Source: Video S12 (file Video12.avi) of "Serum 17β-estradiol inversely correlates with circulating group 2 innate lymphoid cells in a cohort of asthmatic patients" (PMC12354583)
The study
The authors compare control (CTL) human neutrophil-like HL60 cells with plcg2kd cells (by the name, a knockdown of phospholipase C gamma 2). Other movies follow calcium, Ras, PIP3 and actin responses to the chemoattractant fMLP.

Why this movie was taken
It examines migration of the two cell lines under several conditions. It is a montage of 14 panels, CTL in the left column and plcg2kd in the right, in seven rows. Top row: no gradient. Rows 2-3: gradient from a localized source of fMLP. Rows 4-5: SDF-1α. Rows 6-7: LTB4. In each pair the upper row is 0.1 nM and the lower row 100 nM. The images look like transmitted light, with no fluorescent marker mentioned. The legend does not say on which side of a panel the source lies. There are 40 frames; no clock or scale bar is visible, and the frame interval is not given.

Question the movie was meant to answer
How do CTL and plcg2kd cells behave without a gradient and in low or high gradients of each chemoattractant?

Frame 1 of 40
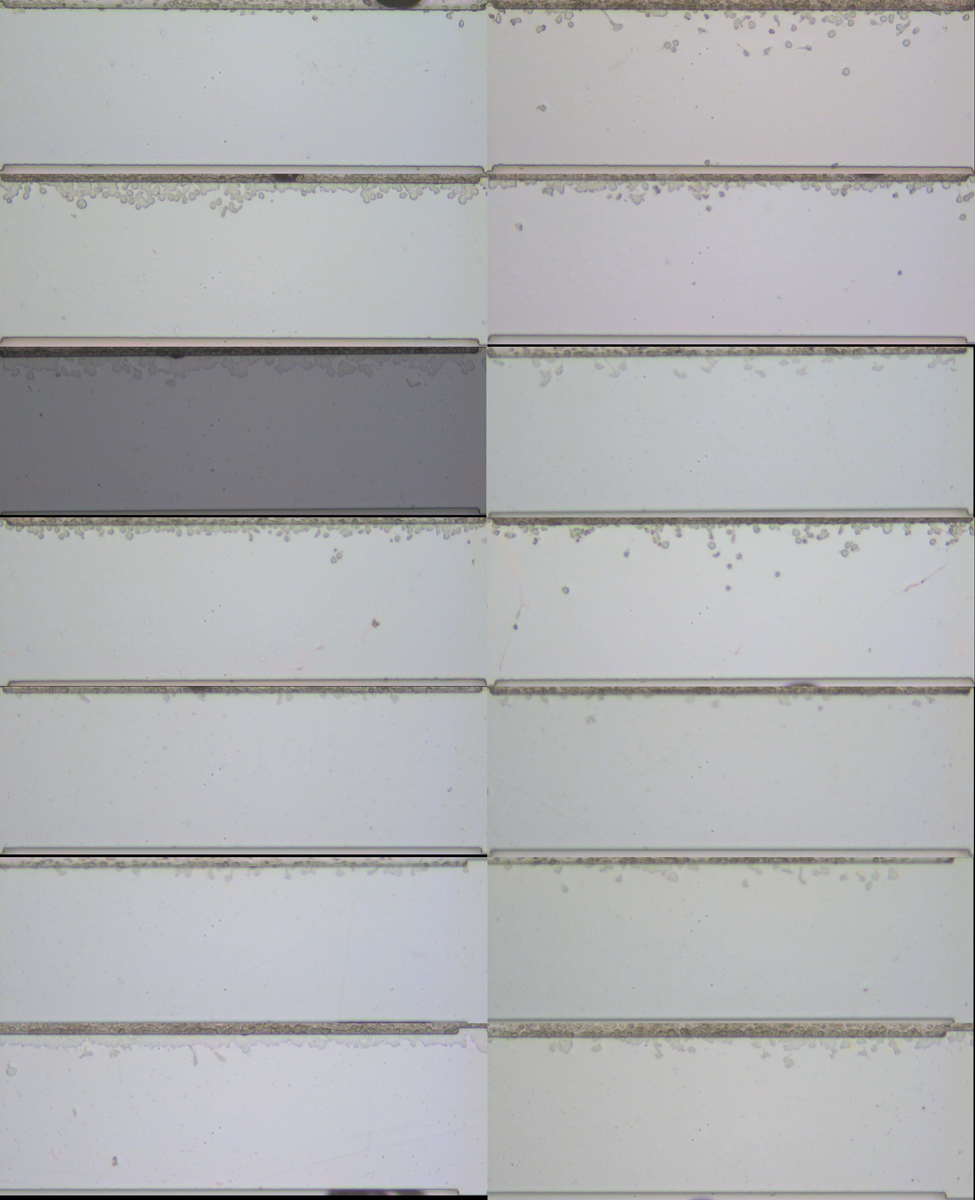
Neutrophil-like HL60 cells crawl by polarizing: actin pushes out a leading front while myosin contracts the rear. fMLP, SDF-1α and LTB4 each act through their own G-protein-coupled receptor, and from other work these receptors feed Ras, PI3K/PIP3 and actin signaling that cells bias toward the higher concentration. PLCγ2 cleaves PIP2 into IP3, which releases calcium, and diacylglycerol, which can promote Ras activation. The experiment asks whether losing PLCγ2 changes how cells read weak or strong gradients, and whether any effect is shared among receptors.

The cells have been gathered into a starting line: in every panel most pack into a dense band along one edge, leaving the chamber floor nearly empty. Directed migration would probably carry them across it, if the source lies opposite. A fringe has already emerged, so the starts are unequal. With no gradient, more plcg2kd than CTL cells lie out on the floor, some elongated, which could reflect loading or spontaneous movement. In 0.1 nM fMLP, CTL cells form a thick fringe of mostly rounded cells, whereas in 100 nM they look flatter and more irregular, suggesting spreading. One frame cannot show direction or speed, so chemotaxis remains untested.

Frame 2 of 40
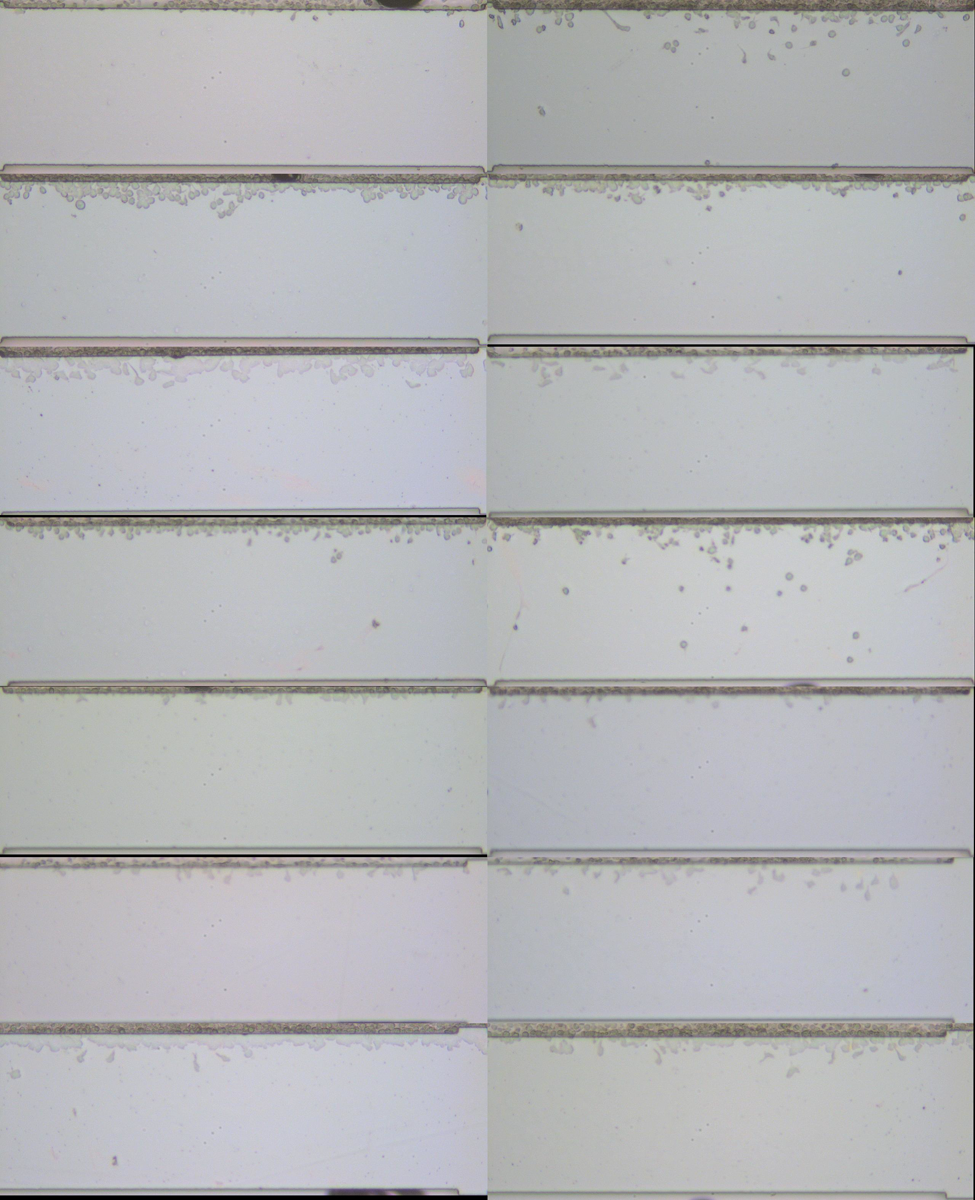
Cells under the 100 nM gradients are beginning to crawl, while most others barely move. In 100 nM fMLP, some CTL cells at the front of the fringe shift outward by about a cell length or less and separate from their neighbours, one trailing a thin tail. That shape fits actin-driven protrusion with a rear still adhering or not yet retracted. In 100 nM LTB4, a few cells of both lines are elongated away from the band, so PLCγ2 loss does not prevent polarization there. With no gradient, CTL cells stay at the band and most scattered plcg2kd cells hold position.

The biggest change is in plcg2kd cells in 0.1 nM SDF-1α, where several new round cells appear far out on the floor. They lie many cell lengths from the band and show no clear front or tail, while nearby fringe cells hardly advance. They were therefore probably carried by fluid or settled from above, and I would not count them as chemotaxis.

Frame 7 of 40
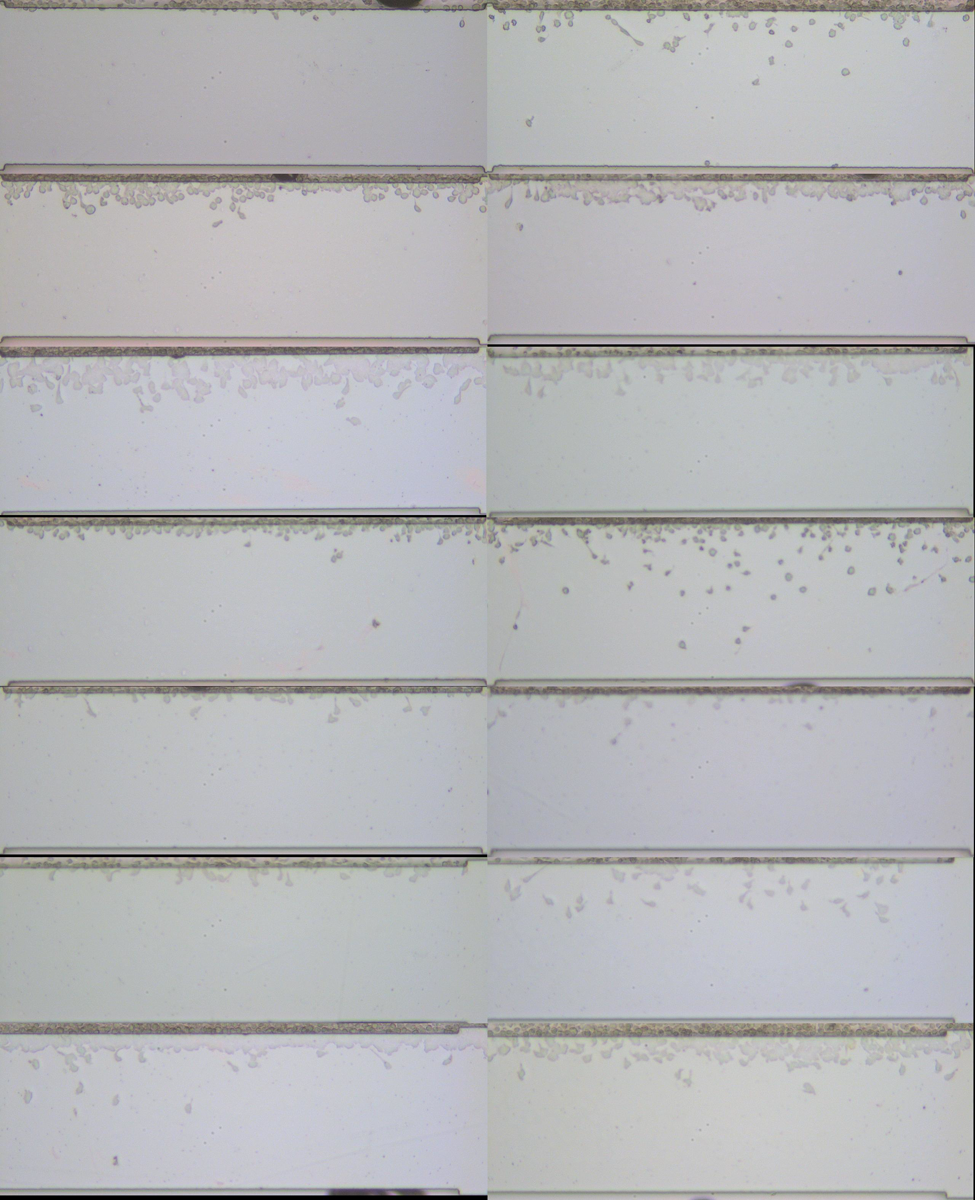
Losing PLCγ2 seems to favour movement in weak gradients, while at 100 nM both lines respond. In 0.1 nM LTB4, plcg2kd cells leave the band and advance about one to two cell lengths, many elongated, whereas CTL cells hardly move. In 0.1 nM fMLP, plcg2kd cells thicken their sparse fringe into a spread sheet, with few leaders escaping. At 100 nM, CTL leaders crawl away singly in fMLP and LTB4, some trailing thin tails, while plcg2kd cells mainly thicken their fringe.

In 0.1 nM SDF-1α, plcg2kd cells keep accumulating on the floor and some now have tails, so active crawling probably contributes alongside the drift I suspected.

Calcium helps bring CAPRI, a Ras-inactivating protein, to the membrane. In other work, HL60 cells lacking CAPRI chemotax better in weak gradients but also have raised basal Ras activity and very active protrusions (PMC9630474). Weaker Ras braking could therefore explain both this pattern and the plcg2kd cells that wander here without a gradient, so movement alone cannot separate keener sensing from raised basal motility.

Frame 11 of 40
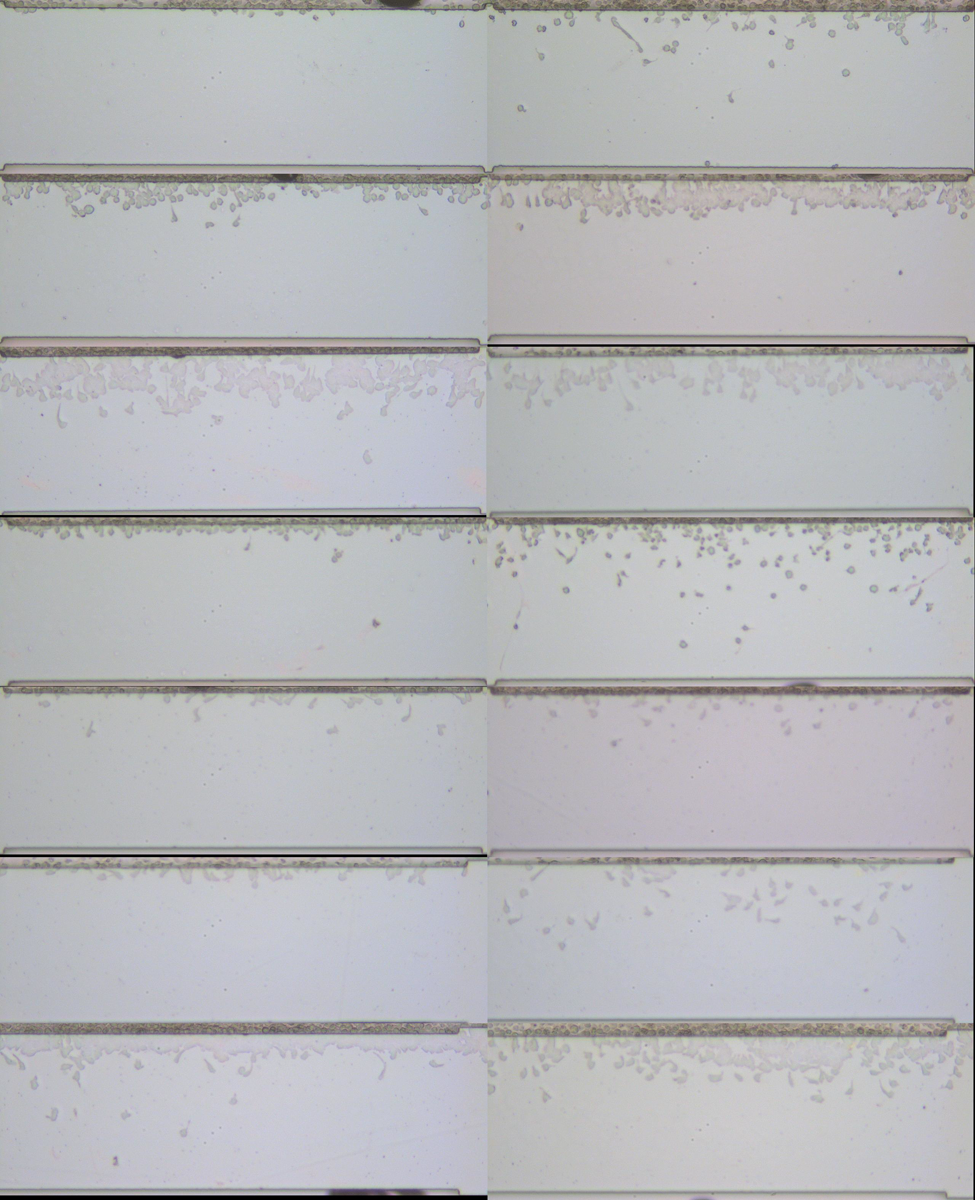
Sensitivity to a weak stimulus still separates the two lines, but some of the added movement in plcg2kd cells needs no gradient. In 0.1 nM LTB4, elongated plcg2kd leaders move about two more cell lengths from the band, whereas CTL cells protrude at its edge without leaving. In 0.1 nM fMLP, the plcg2kd sheet spreads farther, while CTL cells release only a few leaders. With no gradient, one tailed plcg2kd cell crawls one to two cell lengths farther out while round neighbours hold position, so raised basal motility remains a live explanation. Lower Ras braking remains a guess.

In 0.1 nM SDF-1α, the farthest plcg2kd cells stay round and nearly fixed, so their distance from the band is poor evidence of chemotaxis.

At 100 nM, several CTL cells detach and crawl outward in SDF-1α, and CTL leaders continue in fMLP and LTB4, some still trailing tails that suggest slow rear release. In 100 nM LTB4, plcg2kd cells no longer only thicken their fringe: many now separate, so they can also convert strong stimulation into single-cell crawling.

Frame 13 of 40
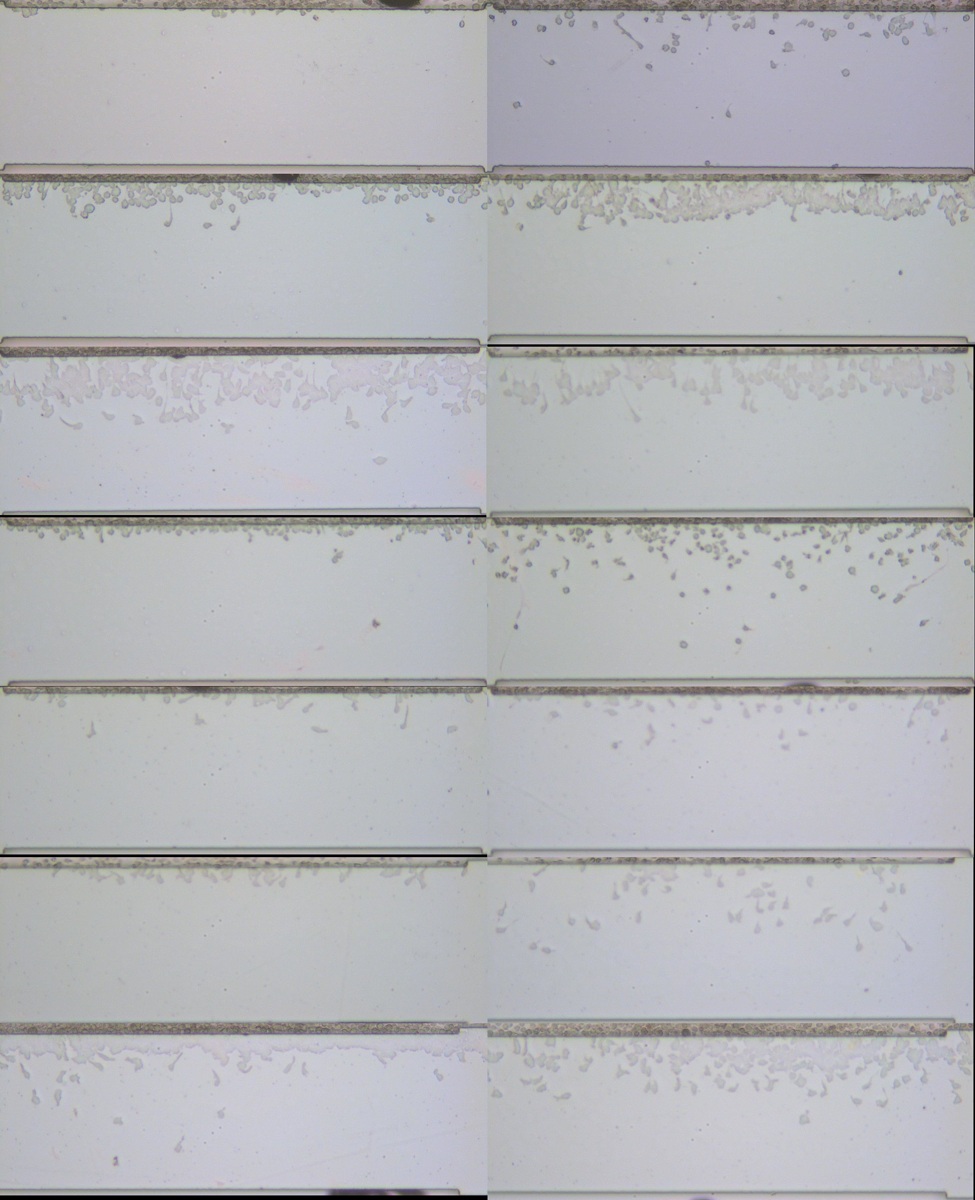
Crawling and gradient reading are coming apart at 100 nM: CTL cells in SDF-1α stay polarized and active but gain little ground. Two leaders slide sideways, and another loses its branched shape, becoming elongated almost in place. Competing actin fronts probably resolve into one without setting a stable heading; a shallow gradient or dulled receptor response could explain this. In the same stimulus, plcg2kd cells advance, with several now separated from the band, so PLCγ2 is not needed to leave it.

In 100 nM LTB4, the plcg2kd fringe continues loosening into single, elongated cells. In 0.1 nM LTB4, the contrast persists, although the farthest plcg2kd cells gain little while some behind catch up. CTL cells there still only reshape at the edge.

With no gradient, one tailed plcg2kd cell moves outward by about a cell length while most stay near their positions, so some basal motility remains a contributor. The farthest plcg2kd cells in 0.1 nM SDF-1α remain round and fixed.

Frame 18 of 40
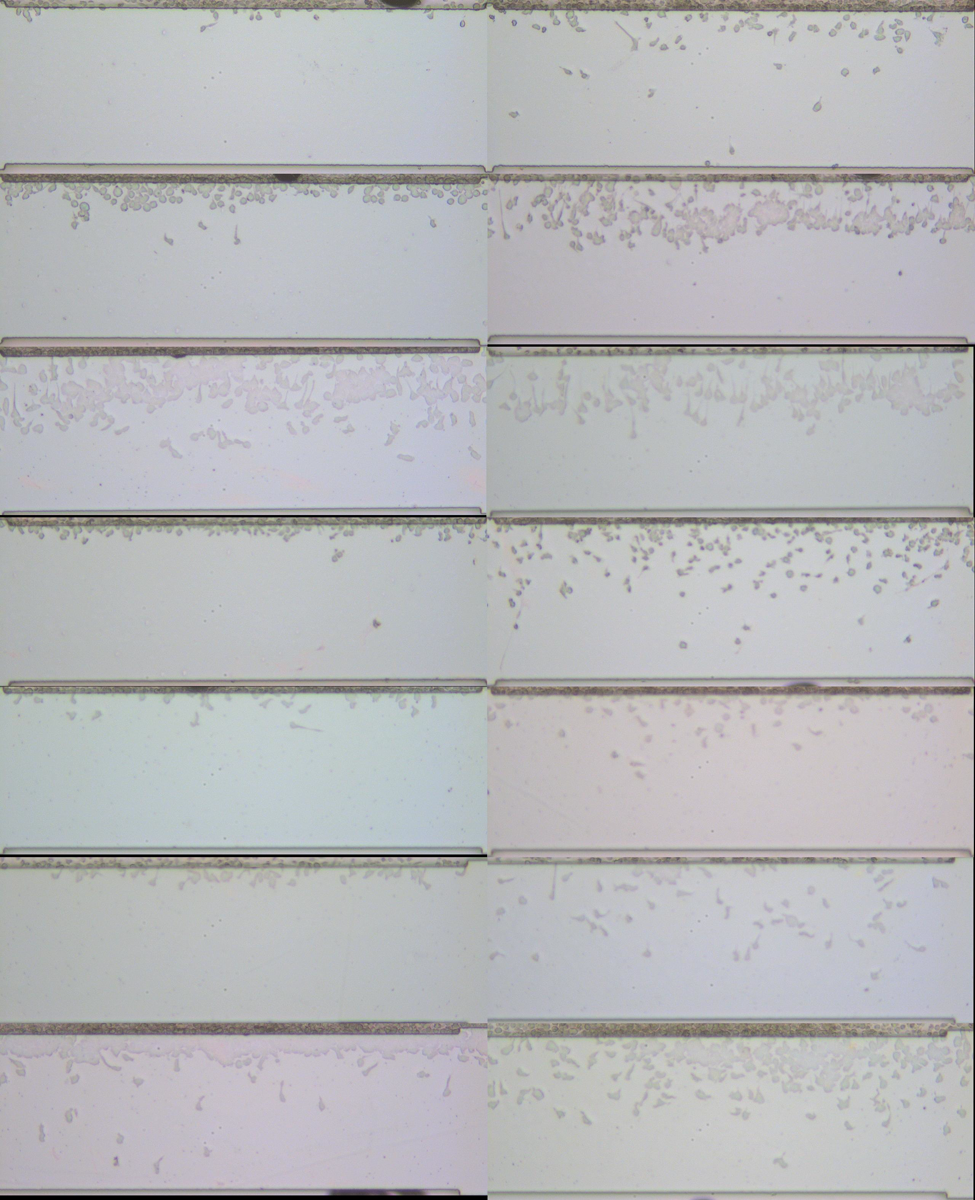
In weak fMLP, PLCγ2-deficient cells are now migrating as a population. The spread sheet leaves the band, opens a partly cleared strip behind it, and breaks into rafts and single cells while more cells enter from behind. Net movement of the rear as well as the front argues against simple spreading. Neutrophils can relay attraction by releasing LTB4 in other work (PMC8262914), which might hold the rafts together, but adhesion alone could too. CTL cells there stay mostly rounded, with a few leaders gaining little.

At 100 nM fMLP, CTL leaders advance in a broader front. The plcg2kd fringe also moves out, led by long-tailed cells whose rears probably release slowly. In 100 nM SDF-1α, plcg2kd leaders gain ground while CTL cells stay near the band, one stretched sideways.

With no gradient, two tailed plcg2kd cells move outward by about three and six cell lengths, one nearing the far edge. Unguided motility is therefore substantial, and outward displacement alone cannot prove chemotaxis.

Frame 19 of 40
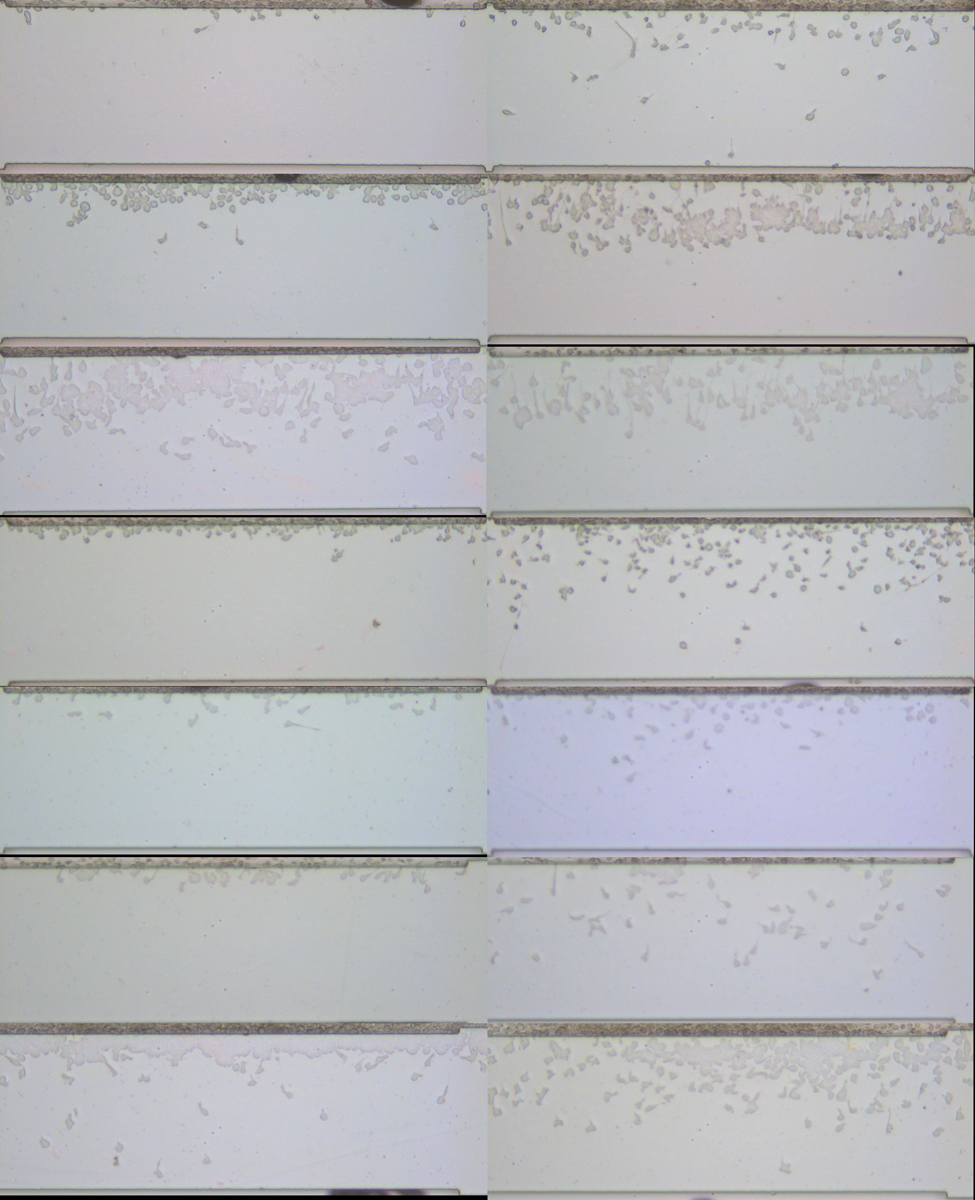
Outward advance is now small, and some polarized cells are turning rather than gaining ground. In 100 nM SDF-1α, several plcg2kd leaders shift sideways by about a cell length, some with their long axes across the chamber, so their fronts are active but their heading is not fixed. The gradient may be weak where they are, but one short interval cannot separate poor steering from a normal correction. A lone round body appearing far ahead was probably carried in.

In 0.1 nM SDF-1α, two distant plcg2kd cells also crawl, one outward and a tailed one sideways, while others stay fixed; my description of the farthest cells as all immobile no longer holds.

In 100 nM fMLP, the plcg2kd fringe still creeps outward, with its longest-tailed leader almost stalled, consistent with slow rear release. The contrast in 0.1 nM fMLP and LTB4 persists: CTL cells barely advance.

